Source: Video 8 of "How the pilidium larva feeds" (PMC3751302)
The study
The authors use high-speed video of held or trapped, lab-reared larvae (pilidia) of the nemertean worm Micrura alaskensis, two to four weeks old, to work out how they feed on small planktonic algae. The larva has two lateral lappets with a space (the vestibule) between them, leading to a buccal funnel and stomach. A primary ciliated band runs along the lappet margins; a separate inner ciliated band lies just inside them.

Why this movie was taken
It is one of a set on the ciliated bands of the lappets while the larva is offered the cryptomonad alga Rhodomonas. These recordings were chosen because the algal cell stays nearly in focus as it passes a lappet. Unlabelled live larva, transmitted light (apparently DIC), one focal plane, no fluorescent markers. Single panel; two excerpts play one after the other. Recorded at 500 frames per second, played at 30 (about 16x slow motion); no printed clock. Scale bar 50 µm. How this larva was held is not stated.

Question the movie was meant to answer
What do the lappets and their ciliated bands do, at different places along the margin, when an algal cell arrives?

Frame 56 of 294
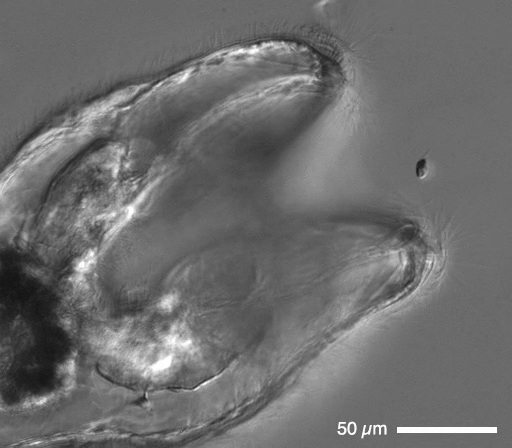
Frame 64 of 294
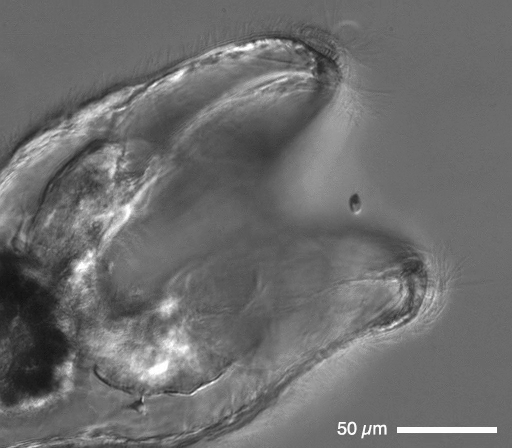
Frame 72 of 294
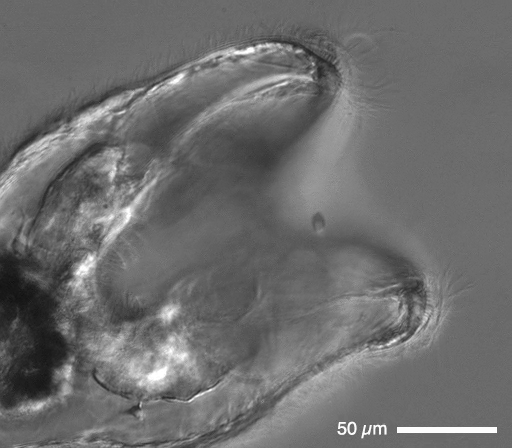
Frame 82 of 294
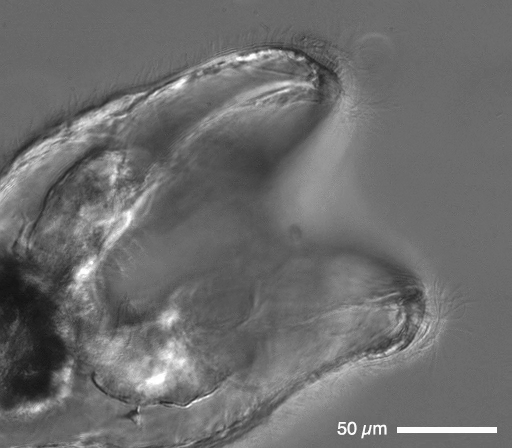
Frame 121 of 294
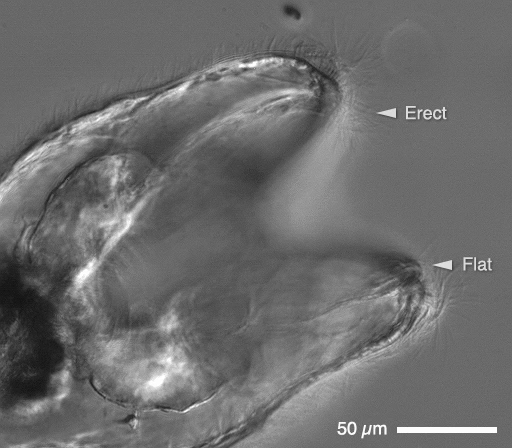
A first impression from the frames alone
Inner cilia take opposite postures on the two lappets, and the sides exchange when the other lappet swings. Seen: in the first capture, cilia drop from view on the swinging lappet's vestibular face at about frames 50-56, and cilia on the nearly still opposite lappet stand out from about 64-72. In the second capture the roles reverse, with erect cilia on the still lappet from about 206-215. The authors' own labels at frames 109 and 252 confirm flat and erect. The erect cilia stand outward across the entrance while algae are drawn inward past the mouth at up to about 2.7 mm/s, so passive bending by inflow is a poor explanation for them, although it could explain the flat ones. In both captures erection is noticed after swing onset, by roughly 35-50 ms and 15-35 ms. Meanwhile the long marginal cilia keep sweeping. Established: inner bands are reported to beat outward during prey capture (PMC5655816). Inference: one signal, probably nervous, drives muscle and flattening on one lappet and erection on the other, while sparing the primary band.

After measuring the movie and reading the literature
Larva keeps cilia flat where food entered
When this worm larva swallows an algal cell, a row of inner cilia stands up on the opposite flap but stays down on the flap the cell passed over, and the authors already say so in the movie's own legend.

Untested first: nobody imposed flow, silenced nerve or muscle, or recorded a signal, so the cause of these postures is unknown.

The pilidium has an inner row of cilia just inside each lappet margin. The first reader saw it lie flat on the lappet that swings open and stand up on the other, with roles exchanged in the second excerpt. This holds in 2 of 2 excerpts. Beyond the opposite lappet's margin, cilia texture rises from 3.41 to 5.22 and from 2.71 to 6.62, while the excerpt-2 swinging lappet stays at baseline. Erection follows swing onset by about 20-30 ms in excerpt 2 and 25-45 ms in excerpt 1, where two measures disagree. Motion energy on the excerpt-2 opposite lappet grows about 13-fold, so these cilia are moving actively, though their direction is not constant in my measure. Both label pauses are frozen frames. The excerpt-1 fall (4.55 to 2.91) coincides with the tip rotating and blurring, so active lowering is uncertain.

Does posture follow the swing? It does in 4 of 5 captures I could score: both excerpts, Video 7 (swinging texture about 4.7 to 3.4 at first) and Video 5 by eye. It fails in Video 6, where the swinging upper lappet also erects its inner cilia from about frame 94 and the opposite lappet switches about 12 ms after onset. The paper says that captured cell was far out of focus. The authors' rule, flat only where the cell enters, fits 5 of 5, but only the two Video 8 entries are both in focus and measured. Video 7's alga was blurred before capture, its swinging lappet erects later, and one opposite-lappet region was already rising before the swing. Video 5's cell was up to 10 µm out of focus.

The claim that the primary band is spared gets a mixed answer. Its travelling lines continue on the two flat lappets. On the erect ones, excerpt 2 loses its single direction (-0.68, -0.40, +0.22) but excerpt 1 does not (+0.17, +0.44, +0.65). The paper reports that the primary band usually diminishes or stops where the inner band beats and continues in the entry zone.

All of this is in print: the Video 8 legend states that the inner band erects opposite and stays more or less at rest where the cell entered, and the text reads it as an entrance ramp with a barricade. A nervous signal is plausible, since a related pilidium has a separate inner neurite bundle in its lateral lobes, but it is not shown. The finding is real and already reported by its authors; only rough lags are added.

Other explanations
1. Posture follows which lappet swings (first reader). For: 4 of 5 captures (Video 8 twice, Videos 5 and 7). Against: Video 6, where the swinging lappet is also erect (Fig. 5B legend, 'both lappets activate'). In the other four, swing and entry coincide, so they cannot separate the two rules. About 8%.
2. Passive bending by inflow or lappet movement. For: could press the swinging lappet's cilia down; never tested. Against: erect cilia point out across the entrance while algae move in, motion energy rises about 13-fold, and the Video 6 swinging lappet is not flattened. About 5% for both postures; more as a contributor to flattening.
3. Focus or rotation artefact. For: excerpt-1 lower tip turns and blurs. Against: excerpt-2 opposite tip is nearly stationary up to frame 223 while texture rises. About 5% overall; plausible for part of the excerpt-1 fall.
4. One nervous signal, sparing the primary band. The signal is untested. The sparing holds on the 2 flat lappets (traces continue). On the erect lappets: excerpt 2 loses its single direction (index -0.68, -0.40, then +0.22), but excerpt 1 does not (+0.17, +0.44, then +0.65), so the evidence from this movie is mixed. In Video 6 the opposite lappet's mid-margin zone changes (-0.59 to +0.08) and Fig. 5C shows the stall. This concerns mechanism and does not exclude the best explanation.

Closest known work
PMC3751302 (opened): same finding from the same movie; what is left is only the rough lags for Video 8. PMC5655816 (opened): inner bands beat opposite to the primary band during prey capture; nothing on flat versus erect zones. PMC3670813 (opened): in Lineus albocinctus, an inner FMRFamide-like marginal neurite bundle only in the lateral lobes, and an outer one in all lobes; anatomy only. PMC7017327 and PMC5531833: search hits, not opened.

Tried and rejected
Swing-follows-posture rule: contradicted by 1 of 5 captures (Video 6). Timing across label freezes: duplicates. Texture 'onsets' at 242 (text label) and 223 (passing alga) on the excerpt-2 upper lappet. Corner water control: contaminated by algae and cilia, not used. Kymograph direction index as a beat direction for the inner band: changes sign, not used. The swinging vestibular zone in excerpt 2 also changes index (+0.38 to -0.29), with low energy (3379/1520 to 2224/4065) and an alga passing; not interpreted. Video 7 opposite ROI b: rises before the swing, so not a clean onset. Video 4: too small in scale.

